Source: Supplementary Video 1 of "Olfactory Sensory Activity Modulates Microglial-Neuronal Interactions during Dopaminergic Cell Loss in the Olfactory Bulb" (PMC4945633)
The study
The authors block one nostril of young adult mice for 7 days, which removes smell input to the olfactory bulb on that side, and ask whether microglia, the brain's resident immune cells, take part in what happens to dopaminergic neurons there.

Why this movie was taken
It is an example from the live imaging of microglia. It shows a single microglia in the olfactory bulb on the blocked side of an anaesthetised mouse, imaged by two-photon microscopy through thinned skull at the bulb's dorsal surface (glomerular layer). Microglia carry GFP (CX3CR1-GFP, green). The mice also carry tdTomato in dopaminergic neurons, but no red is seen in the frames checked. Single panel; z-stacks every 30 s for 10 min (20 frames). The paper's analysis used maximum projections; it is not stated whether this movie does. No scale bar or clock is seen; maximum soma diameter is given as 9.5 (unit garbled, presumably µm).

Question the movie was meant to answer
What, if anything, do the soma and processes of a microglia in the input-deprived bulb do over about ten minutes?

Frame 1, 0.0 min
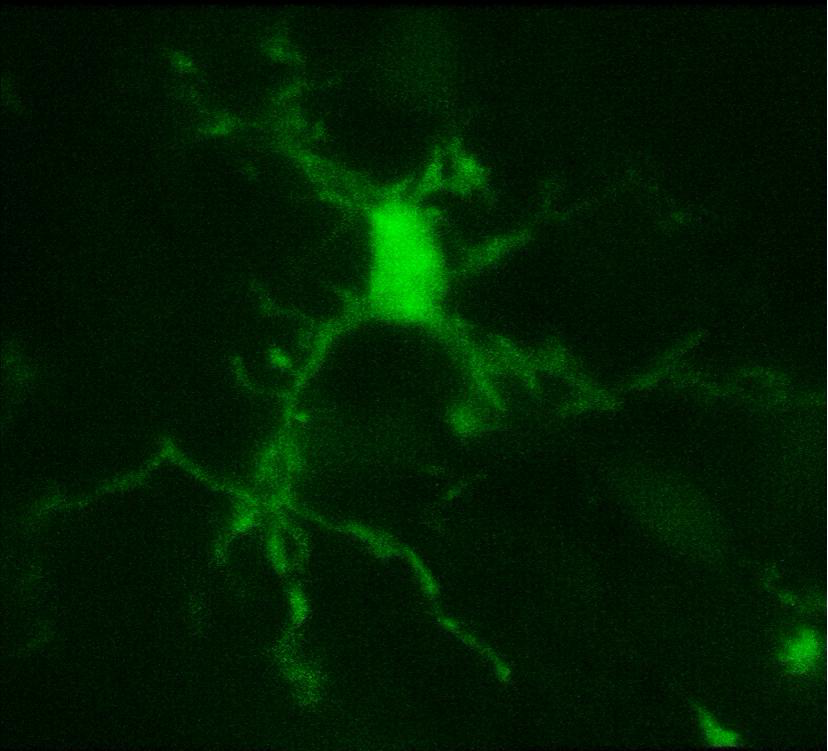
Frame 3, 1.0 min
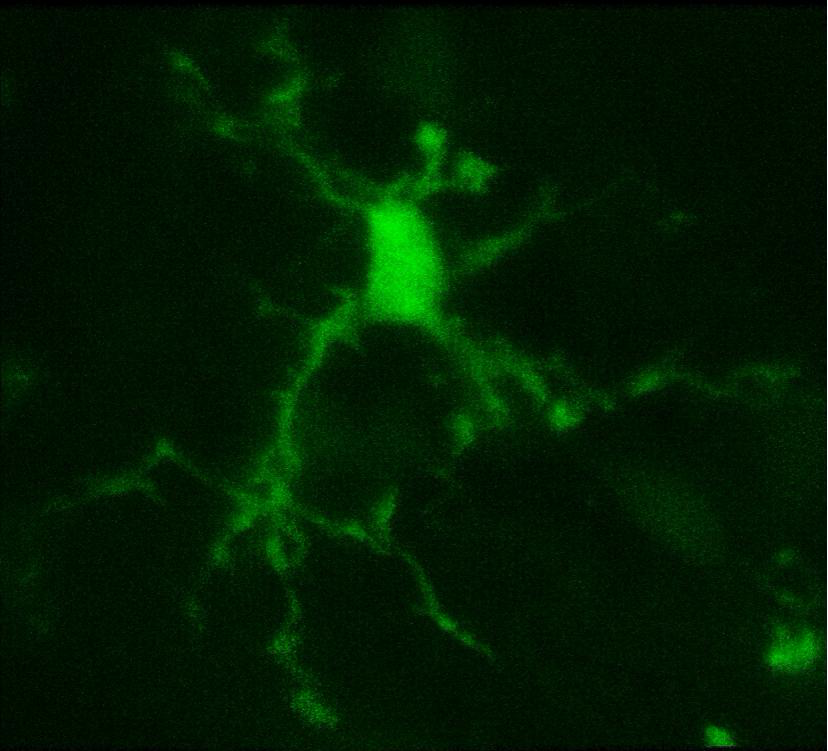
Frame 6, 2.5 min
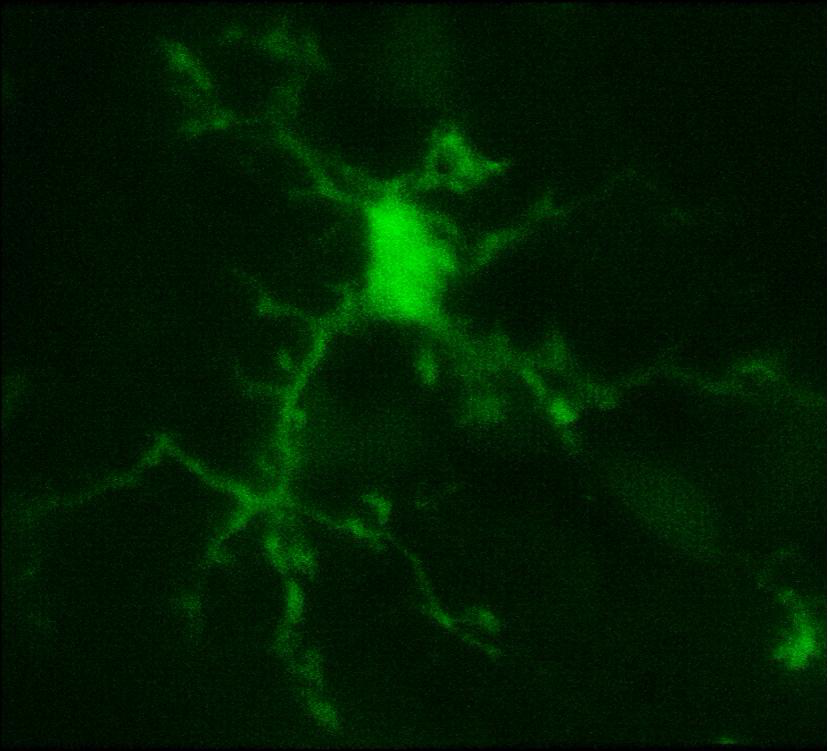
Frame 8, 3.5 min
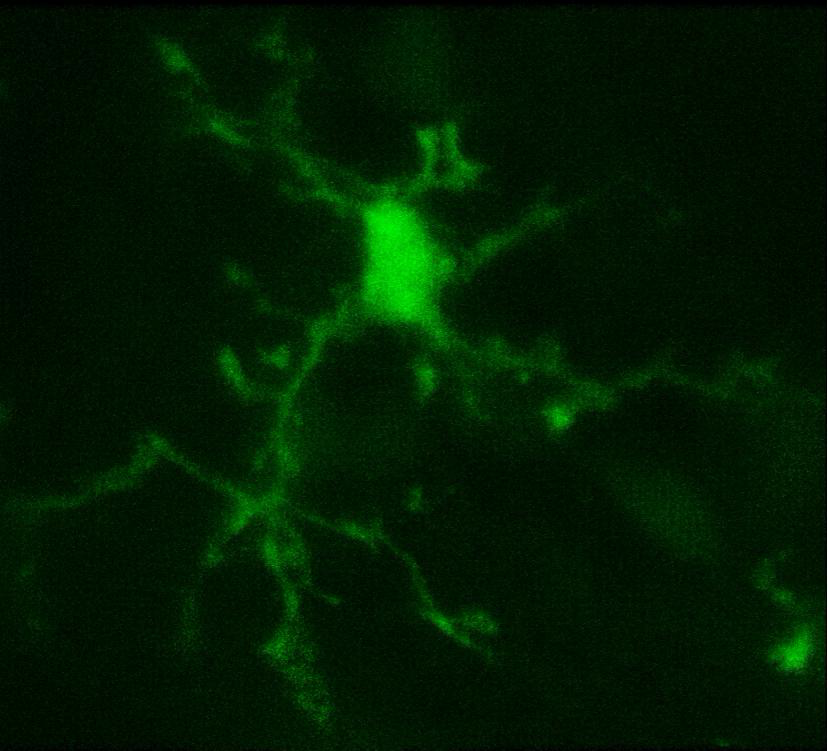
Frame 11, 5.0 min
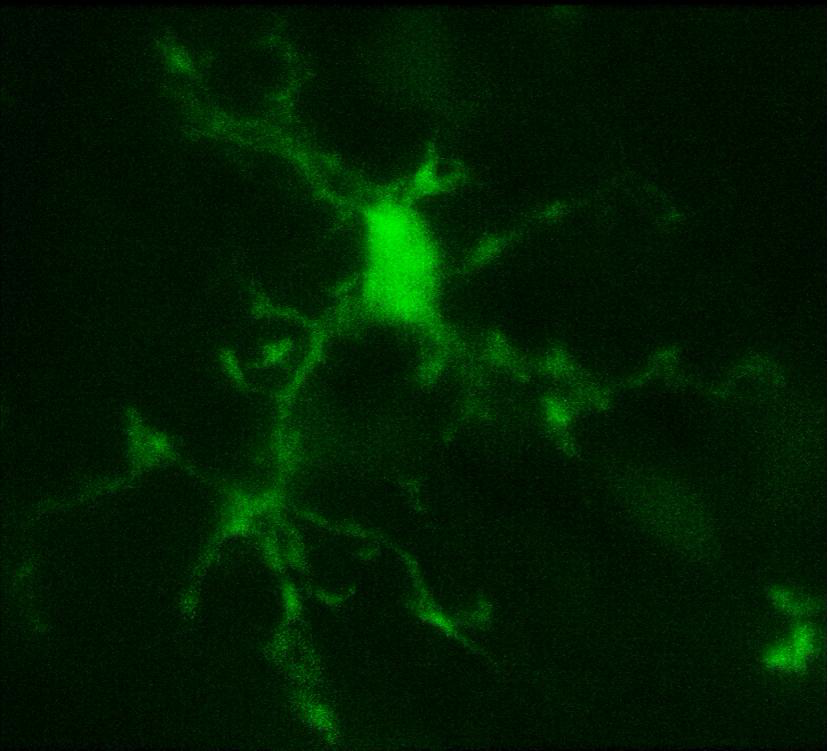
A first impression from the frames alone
The upper-pole arms may outline a fixed, unlabelled object for about four minutes. Seen: the ending is looped at 0.0-0.5 min, splits into two bulb-tipped arms at 1.0 min, closes as a ring at 2.0-3.0 min and becomes two upright arms at 3.5-4.0 min. By eye, the dark gap stays in roughly the same place relative to the soma while the GFP around it rearranges. The notes read the ring as brief contact or overlapping arms. A gap steadier than the arms would instead suggest that they are feeling around one small structure, such as a bouton, dendrite or capillary branch in cross-section (inference). The arms later withdraw without visible uptake, so this could be prolonged inspection followed by release.

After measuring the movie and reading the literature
Microglial arms reshape around one steady dark gap
In one immune cell of a living mouse brain, the arms of one branch reshape for about five minutes around a small dark gap that stays put, then one arm draws back and regrows beside nearly the same place, but whether anything sits in the gap was not tested.

The tests that would decide this finding cannot be run here: there is no z-stack, no label for synapses, dendrites or vessels, and no second time-lapse. The one comparison that could be sharpened also weakened the case. Tracked fairly, the gap is only marginally the steadiest of 19 notches in this cell, 2.3 pixels against 2.6 for the next; the larger margin in my first comparison did not hold.

What is seen is real. In one process of one cell, the ending is a loop, a split pair, a ring and two upright arms, as the first reader wrote. A closed dark gap is detected in 11 of 11 frames from 0 to 5.0 min, though only weakly at 1.0 and 5.0 min. The gap varies by about 1.5-2 pixels per axis while the neighbouring lobe moves by 4-5, and does not significantly follow it. Its inner edges and floor are steadier than the outer edges. The centre never exceeds 60 grey levels in 20 frames, but passes 50 in three. It is no sensor mark, since its raw position follows image drift.

The ending of the story differs from the reader's. The right arm withdraws at 5.5-6.0 min, then regrows. The notch comes back 4-8 pixels off at 8.0-8.5 min and within 2 pixels at 9.0-9.5 min. A few other notches in the cell also end near their old places, so this is suggestive rather than special.

Does the gap hold an object? I cannot tell. A still stalk and fixed branch point with a moving side arm explain most of it, about 45%: the stalk hardly moves, and rotating the ending at random by 5-10 degrees barely changes the hole. A small unlabelled structure remains about 40%, favoured by the steady inner edges and the lack of filling. Overlap in depth takes about 12%. Inspection, release, and the identity of any target are untested. The gap is no steadier relative to a neighbouring cell than relative to the soma, so anchoring to tissue is not shown.

The paper uses the movie for extension and retraction only, and its wrapping and engulfment data are from fixed tissue. Another cell in Fig 5B appears to have similar small gaps. Cups that form and retract in minutes are known in spinal cord, and cups occur in deprived visual cortex; apparent encapsulation is often mere apposition. What remains new is one measured example in the olfactory bulb.

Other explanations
(1) A fixed unlabelled structure (neurite, bouton, glial process) shapes the arms: about 40%. FOR: steadier inner than outer edges, no filling in 20 of 20 frames at threshold 60, deepest never-filled hole in the cell. AGAINST: no object seen; no separate signal in the gap when the arm is gone; steadiness barely exceeds other notches; displaced in frames 17-18. That it is prolonged inspection followed by release: about 10-15%; the arm regrows after about a minute, which speaks against a final release. (2) Arms at different depths forming a ring only in projection: about 12%; not testable, no z-stack supplied. It may contribute to the geometry explanation. (3) Artefact of sensor, drift or display: under 3%. (4) Capillary as the object: unlikely, gap about 1 um wide against several um for a capillary (established knowledge). (5) Phagocytic cup: compatible in shape and timing with rival 1; cargo and uptake untested as no red is seen.

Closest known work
NEAREST: PMC7250868 (opened by passages): claw-like phagocytic cups form and retract on microglial processes; mean 5.6 min control and 8.5 min activated, one example over about 4 min. Same: shape and time course. Differs: ex vivo spinal cord after axotomy. Left as new here: only that one such ending, in vivo in the deprived olfactory bulb, keeps a steady unfilled gap through ring, fork and regrowth. PMC2970556 (opened by passages): EM finger-like protrusions wrapping a spine; cups in deprived visual cortex, some stable, one around a labelled neuronal element. PMC5964317 (opened by passages): most light-microscope encapsulations were simple appositions by EM; microglia also enwrap their own processes. PMC7062469 (opened by passages): bulb microglia interact with mushroom spines more often than in shifted controls; labelled targets. PMC5734876 (opened by passages): microglial contacts with adult-born bulb neurons. PMC5015055, PMC9946443: abstracts only.

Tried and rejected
AGAINST MY READING: rerunning the 19-notch comparison with a fairer tracker removed the gap's apparent outlier status (2.3 against 2.6 px; a check, earlier), so my earlier 55-60% for an object is lowered to 40%. Rotation null does not exclude a fork. Isotropic jitter of 1-2 px SD per axis hardly changes the hole, so its depth is a loose test of steadiness. Tracker setting with y correlation p=0.02. Frames 17-18 displaced. Tissue frame no steadier than soma frame, so anchoring to tissue rather than the cell is not shown. No separate signal in the gap at frames 12-13. Phase correlation on the dim cell failed; template matching used instead. CANNOT BE RUN: depth check (no z-stack), identity of contents (no label, vessel or synapse channel), repeat in another time-lapse, open-bulb control, EM.

